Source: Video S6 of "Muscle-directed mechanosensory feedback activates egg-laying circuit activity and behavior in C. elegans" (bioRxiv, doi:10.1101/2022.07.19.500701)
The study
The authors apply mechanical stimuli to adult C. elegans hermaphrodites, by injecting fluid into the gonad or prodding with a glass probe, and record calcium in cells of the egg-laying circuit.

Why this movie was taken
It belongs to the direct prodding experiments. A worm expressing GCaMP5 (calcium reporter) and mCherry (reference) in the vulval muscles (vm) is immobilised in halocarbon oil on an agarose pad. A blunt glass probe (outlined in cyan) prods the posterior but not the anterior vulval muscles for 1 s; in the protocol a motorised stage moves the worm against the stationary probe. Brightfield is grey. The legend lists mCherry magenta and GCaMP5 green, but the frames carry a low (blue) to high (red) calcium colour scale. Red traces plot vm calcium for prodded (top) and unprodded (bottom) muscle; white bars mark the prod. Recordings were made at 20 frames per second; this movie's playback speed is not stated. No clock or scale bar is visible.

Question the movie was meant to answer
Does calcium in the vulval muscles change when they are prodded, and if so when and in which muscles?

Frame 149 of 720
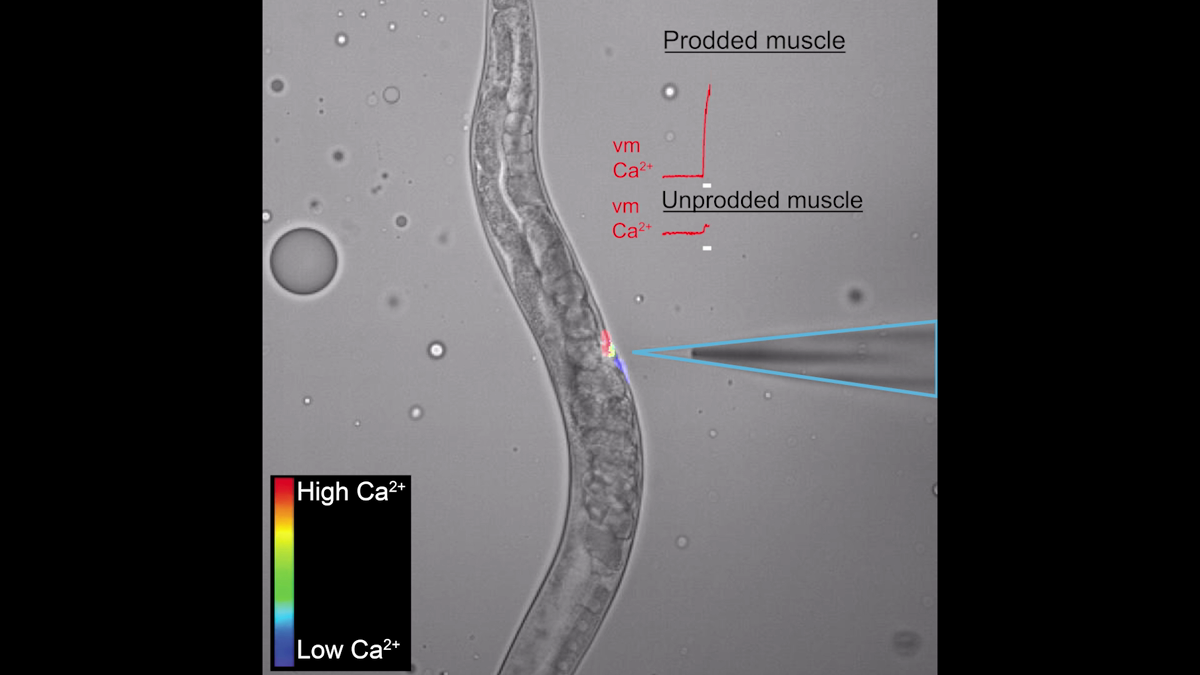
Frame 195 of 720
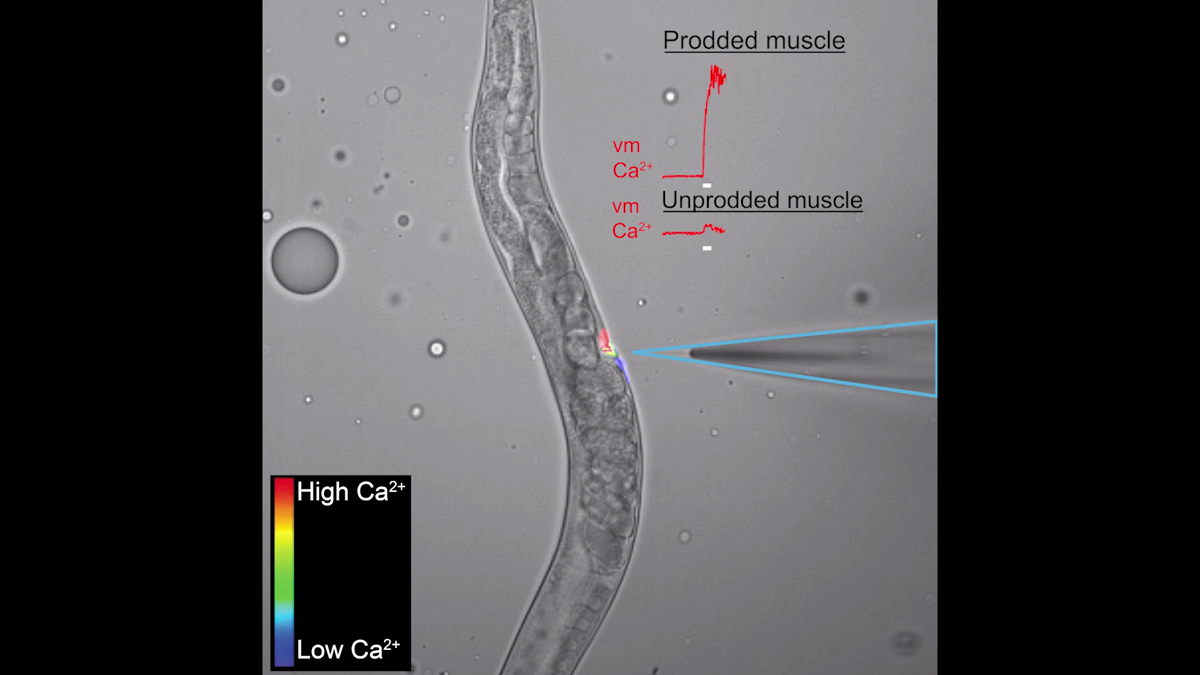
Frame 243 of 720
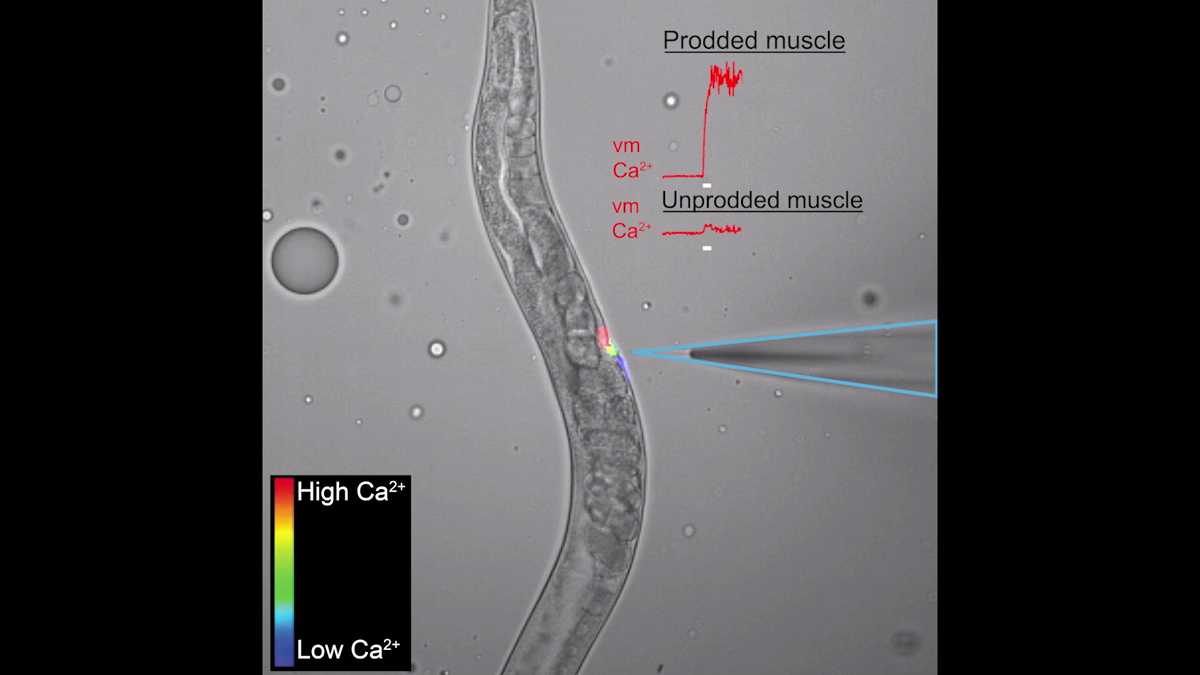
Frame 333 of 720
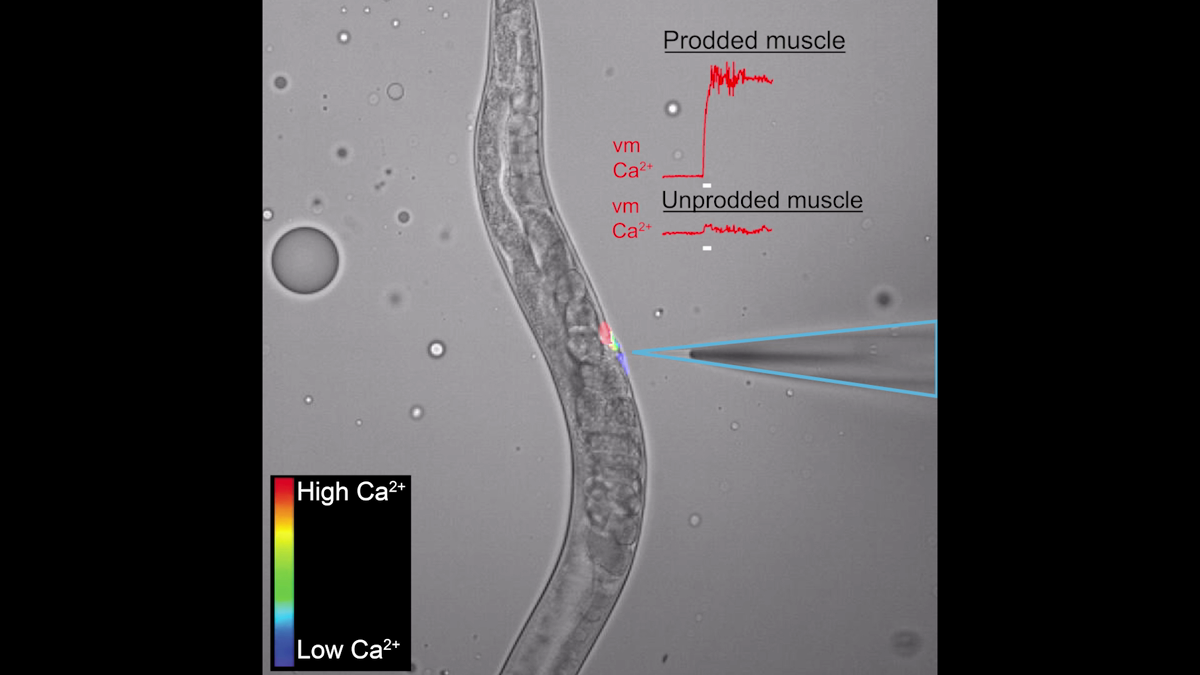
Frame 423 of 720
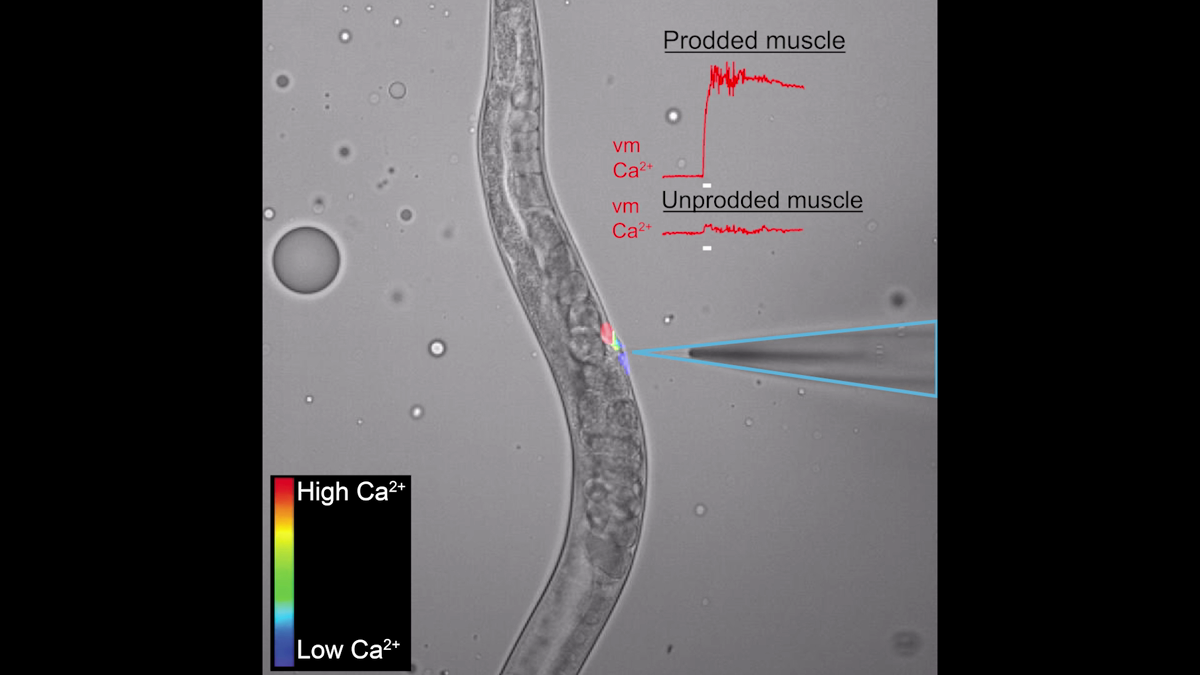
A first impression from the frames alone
A roughly one-second prod leaves a calcium load that has barely recovered by the end of the movie. Seen: the pit disappears by frame 149. The prodded trace then rises further, holds a plateau, and declines so slowly that nearly four-fifths of the plateau rise remains at frame 719, with the far part still at the top of the colour scale. Established: GCaMP5 decay after calcium falls takes about a second or so, and ordinary vulval muscle twitches end within seconds, so neither explains this. Inference: the strain sets off a state that sustains itself. Candidates are a plateau-like depolarisation with voltage-gated channels, continuing store release, overloaded clearance, or a slowly resealing membrane wound. A smooth monotonic decline without discrete transients fits a leak or impaired clearance somewhat better than repeated firing, but does not decide between them.

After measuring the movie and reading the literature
Prodded egg-laying muscle stays calcium-loaded long after release
In one filmed worm, an egg-laying muscle pressed by a glass probe for about one second kept roughly four-fifths of its calcium rise some 24 seconds after release; a long tail is usual for this muscle in this preparation, and why it was so long here is untested.

Vulval muscles open the worm's vulva to release eggs. In this movie a probe presses one side for about a second and the touched muscle's calcium ratio rises sharply. The worm jumps onto the probe at frame 125 and off at frame 149. The claim rests on one prod in one animal, and no test of mechanism was possible: there is no prodding with channel blockers, no dye, no raw channels and no longer record.

What is seen: the authors' on-screen trace holds a plateau of 98 px over a baseline with sd 0.26 px and ends at 78 px, so 80% remains about 24 s after release by the one-second bar (19 s if the file plays at 30 frames/s). The unprodded muscle stays within about 2-5 px. The first reader's observation is therefore confirmed.

What goes against its strongest wording: recovery is uneven. The far segment stays red, but red is the clipped end of the scale; a segment nearer the vulva goes from yellow-green to blue, and red area falls from about 264 to 188 px. The decline's shape is undetermined: 82 s to zero, or 14 s onto a pedestal near 72 px, the latter fitting better. The one other displayed prod trace, Figure 4C, also stays high but falls faster, to about 73% at 9 s against 96% here.

The first reader compared the decay with GCaMP5 kinetics and ordinary twitches. The fairer comparison is the same muscle in the same immobilised preparation. After gonad injection calcium takes about 20 s on average, and up to about 67 s, to fall to 37% (Figure 3E); the movie control keeps 0.38 at 15 s. The paper remarks on this slowness. A long tail is thus usual here. This one is longer than the injection control, which keeps an added component alive.

What is untested: the cause. L-type channels are needed for a full injection response (Figure 1E-F). A leak is plausible, since wounded worm epidermis holds calcium for at least an hour (PMC7855202). The lower body had not fully returned to place, so lingering deformation is open too. Bleaching is unlikely because the neighbour and baseline are flat, but a cell-confined mCherry loss is not excluded.

The paper averages only the 5 s after a prod, so the tail is plotted but unmeasured. I rate it a modest new case of a known slow decay. The authors' 21 paired recordings could show how common it is; second prods, blockers and dye would separate the causes.

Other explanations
The numbers are not mutually exclusive with one another, since one tail can have several sources.
1. Membrane damage or local leak, about 25% as a main contributor. For: blunt probe, 50 um stage movement; response confined to the touched muscle; possible pedestal; wounded worm epidermis holds calcium at least 1 h (PMC7855202). Against: a segment recovers to blue; no visible rupture; no dye test; the precedent is epidermis.
2. Self-sustaining L-type (EGL-19) plateau, about 20%. For: injection responses are reduced by egl-19(n582) and nemadipine (Figure 1E-F). Against: the egl-19(n582) trace is smaller but not obviously shorter; the decline is graded, without the abrupt end expected of a plateau within the record; no prod with blocker.
3. Continuing store release or overloaded clearance: cannot tell; no test in the paper's passages read.
4. Residual deformation keeping the stimulus on, about 15%. For: the lower body is still offset by 12 px at frame 151 and 5.6 px at 719. Against: the offset halves while the trace falls by a fifth; contour tracking was unreliable, so local dent is untested.
5. Ratio artefact (mCherry bleaching or loss), under 8%. Against: unprodded muscle under the same light and pre-prod baseline are flat; Movie 1's GCaMP5 signal also decays slowly after injection. Not closed: raw channels absent, and a loss confined to the prodded cell would escape this control.
6. Reporter saturation masking a calcium fall, about 10%. For: the trace is flat for about 6 s. Against: injections reach higher ratio changes in the same reporter (Figure 1D against 4D); this movie's axis is unscaled.

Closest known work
- Nearest: the source preprint 10.1101/2022.07.19.500701 (opened). Same muscle, reporter and stimulus; Figure 4C shows the sustained response, and slow injection decay is quantified. What is left as new: only that in this one recording the tail is followed for about 24 s and is slower than Figure 4C and than the injection control, and that part of the muscle recovers before the rest.
- PMC7855202 (opened by passages): review of worm wound responses; epidermal calcium up for at least 1 h after needle or laser wounding. Same kind of long mechanical after-signal; different tissue, proven wounding.
- PMC5142809 (opened by passages): vulval muscle transients in freely moving worms with the same ratio reporter; no prod; no such tail found in the passages read.
- PMC12633729 (opened by passages): cites the injection work; no prod duration found in those passages.
- PMC8369342 (not opened, search listing): tmc-1 and harsh-touch inhibition of egg laying; behaviour.

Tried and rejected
- Progressive rounding (contracture): red blob aspect falls 2.2 to 1.4, but the whole red-to-green region stays at 2.1-2.4; the colour boundary moves, not the shape.
- Residual dent: chord tracking was corrupted by the cyan outline and particles; no result.
- Bubble registration gave a constant offset with NaN error; discarded.
- Repeated or frozen frames: none among decoded frames; only every second frame was decoded.
- Real-time playback rate: not recoverable; calibrated on the 1 s bar and the prod length.
- Figure 4C was read by eye; no image file was available to digitise.
- Eight literature searches in all (36 include these) found no prodded worm-muscle paper with such a tail; open PMC titles and abstracts only, so a gap in the search is not evidence of novelty.

